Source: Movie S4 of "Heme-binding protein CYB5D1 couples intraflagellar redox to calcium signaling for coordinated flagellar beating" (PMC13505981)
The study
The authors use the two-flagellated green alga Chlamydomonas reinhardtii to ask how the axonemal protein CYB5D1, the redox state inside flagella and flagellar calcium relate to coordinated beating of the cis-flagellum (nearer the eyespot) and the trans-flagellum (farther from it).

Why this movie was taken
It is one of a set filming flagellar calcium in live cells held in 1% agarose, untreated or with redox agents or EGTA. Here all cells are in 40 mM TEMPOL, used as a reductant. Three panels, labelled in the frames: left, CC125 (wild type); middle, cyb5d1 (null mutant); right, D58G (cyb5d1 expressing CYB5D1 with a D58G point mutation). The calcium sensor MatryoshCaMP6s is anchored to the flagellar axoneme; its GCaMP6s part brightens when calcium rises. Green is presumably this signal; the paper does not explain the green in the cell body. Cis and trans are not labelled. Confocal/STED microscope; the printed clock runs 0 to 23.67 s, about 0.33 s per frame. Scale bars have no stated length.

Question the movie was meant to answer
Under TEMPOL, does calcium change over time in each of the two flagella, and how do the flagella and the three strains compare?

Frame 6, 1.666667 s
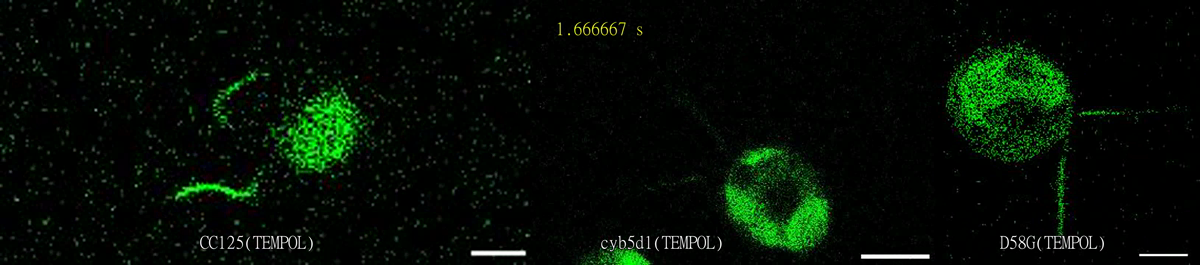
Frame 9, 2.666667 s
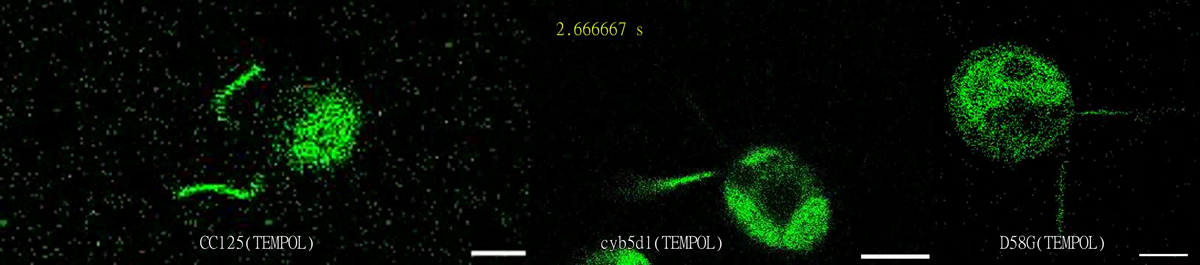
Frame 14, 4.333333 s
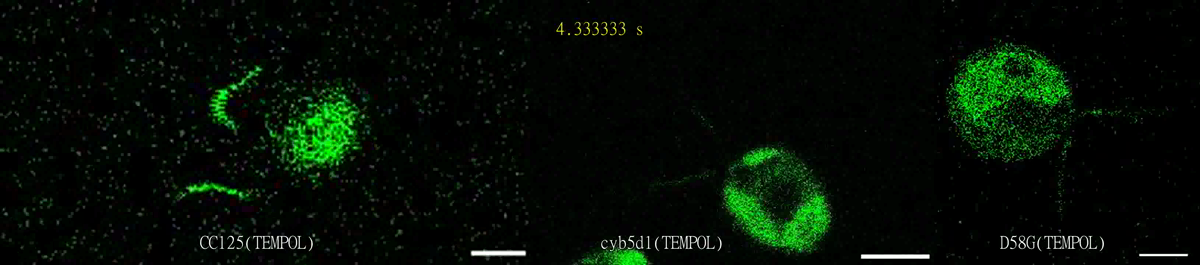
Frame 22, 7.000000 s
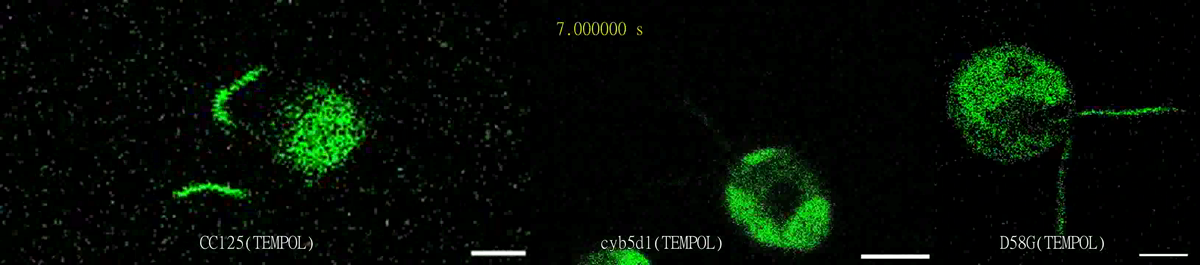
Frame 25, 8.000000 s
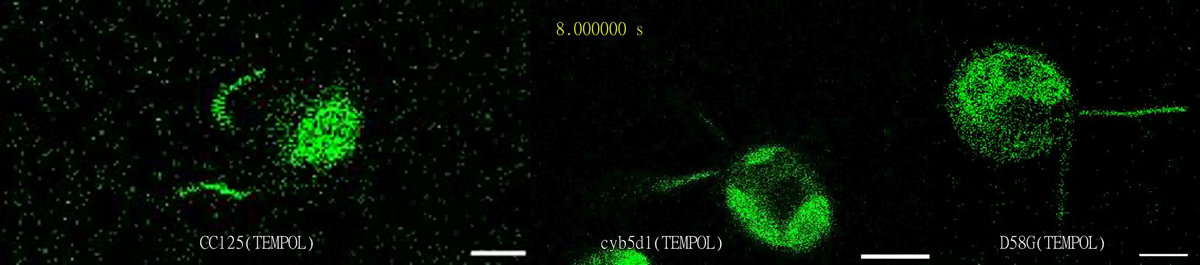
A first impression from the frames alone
A shared slow rhythm: probable calcium rises recur about every 4 to 5 s in all three strains. Seen in frames and notes: the arched wild-type flagellum brightens at about 1.67, 6.67, 10.33, 14.67 and 19.0 s (intervals 5.0, 3.7, 4.3, 4.3 s). The dominant cyb5d1 flagellum fires at about 2.33, 7.33, 11.67, 18.33 and 23.0 s (5.0, 4.3, 6.7, 4.7 s). D58G is looser: the straight flagellum rises near 7.0, 11.33 and 14.67 s, and its partner near 5.33, 9.33 and 19.67 s with a weak rise between. The notes called the pulses intermittent. The intervals instead suggest a slow flagellar calcium oscillator, or a refractory time of several seconds, that survives loss of CYB5D1. In that case CYB5D1 would change the baseline or side-to-side sharing of the signal rather than the timer (inference). With so few cycles, and onsets read by eye, a chance match is quite possible.

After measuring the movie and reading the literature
Flagellar calcium pulses: no shared clock shown
Three of six algal flagella in this movie pulse with calcium at fairly even intervals, but the evenness does not survive correction for the number of traces tested, the third strain gives too few pulses to judge, and the real interval is probably nearer 2 to 3 seconds than the 4 to 5 on the printed clock.

Three needed tests could not be run: a calcium-insensitive channel, long recordings and replicate cells. The test that could be run, regularity against chance, did not survive correction.

Flagella in all three cells pulse: brightness jumps within about one frame and declines over several. The reader's onset times are right for the arched wild-type and dominant cyb5d1 flagella. Three of six flagella, those two and the wild-type hook, look fairly even (CV 0.13-0.17). Across six movies, 4 of 13 testable pulsing flagella reach p<=0.01; after Holm correction the three in this movie stand at 0.07-0.10. Both wild-type results depend on threshold; the arched flagellum has smaller rises between its large ones. The cyb5d1 result does not depend on threshold.

The claim for three strains is not supported. Neither D58G flagellum shows a 4-5 s series, and two listed onsets are absent or marginal. D58G has too few pulses to prove irregularity. The three even flagella differ in interval (permutation p 0.007-0.024), although the arched and cyb5d1 flagella alone cannot be separated (p=0.14).

Other movies show no fixed timer. An untreated cyb5d1 flagellum of constant shape gives intervals of 4 to 11 frames, with separate pulses visible at frames 7, 11 and 17. That rules out a fixed several-second refractory time in that cell. It does not rule one out under TEMPOL, where the shortest cyb5d1 interval is 14 frames. Two cyb5d1 flagella elsewhere have several intervals of 10-14 frames, which favours the reader somewhat. Ordinary recurrent spiking, perhaps with a short recovery time, is my best reading; the mechanism is untested.

The file has two traps. Wild-type and D58G panels freeze after frame 61. The printed clock assumes 3 frames per second, while Methods state 5.22 and matching two other movies to Fig. S10 gives 5.0. If that holds here, the interval is 2 to 3 s. Published rates are mixed: the cyb5d1 value fits 5.22, but S3 wild type and S1 cyb5d1 fit 3 better (conversions mine). Figs. 5 and 6 could not be opened.

The paper already reports low-frequency oscillations and rates. PMC9891718 already reports independent, non-Poisson flagellar spikes, once described as more regular than Poisson. What would be new, a CYB5D1-independent shared clock, is not shown.

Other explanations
1. Slow oscillator or refractory time shared by all strains (reader): for, 3 of 6 S4 flagella in two strains; arched and cyb5d1 not distinguishable (p=0.14). Against, 0 of 2 D58G flagella show the series (too few events to refute), the hook differs, corrected p 0.07-0.10, 4-frame intervals in S1. About 8%.
2. Treatment-dependent pacemaker, regular under TEMPOL or t-BOOH with adjustable period: for, low CV in three S4 and one S3 flagellum. Against, few cycles, threshold dependence in both wild-type S4 flagella, motion in S3. About 15%.
3. Focus or flagellar motion: for, no reference channel; the cyb5d1 S4 and S3 wild-type right flagella move. Against in S4, one-frame rise with slow decay, still flagella in the wild-type and D58G panels, near-flat cell bodies except a D58G rise at 15-17 s and a slow wild-type increase. About 5%.
4. Compression or padding: for, keyframe period 12 frames is near 13. Against, onsets out of phase with keyframes. About 2%; it may add to the weak D58G step at 12.0 s.

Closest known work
PMC9891718 (opened at passages) is nearest: axoneme-anchored GCaMP in Chlamydomonas flagella, cells in agarose. Same: recurrent spikes, no correlation between partner flagella, pattern varies between flagella and over time; spike counts reject Poisson (p<0.0001), called more regularly spaced than Poisson in one place and bursting in another. Differs: no CYB5D1 mutants, no redox agents, no shared period claimed in the passages read. Left as new: only a possible evenness in single TEMPOL-treated wild-type and cyb5d1 cells, not significant after correction.
PMC13505981 (source, opened): low-frequency oscillations and mean rates by strain and treatment.
PMC3555763 (opened): partner flagella generate elevations independently; no intervals.
PMC5111745 (opened at passages): repetitive, non-coincident flagellar elevations after hypo-osmotic shock.
PMC3679542: search result only.

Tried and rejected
Shared period in all three strains: not supported (0 of 2 D58G flagella; three regular flagella differ), though the arched-cyb5d1 pair is compatible with one period. Fixed several-second refractory time in general: contradicted by S1 and S5, not excluded within S4. S6 cyb5d1 left intervals of 3 frames set aside because that flagellum moves. Keyframe artefact: rejected by phase. Calibration from published rates: inconclusive. Fig. S10 kymograph scale bars seemed to disagree with its line plots by eye; I used the line axes, which agree with Methods. 16 of 35 traces were not counted as pulsing (range/median <0.95); detector onsets there are mostly noise, so weak wild-type pulses, including untreated wild type in S1, could be missed.

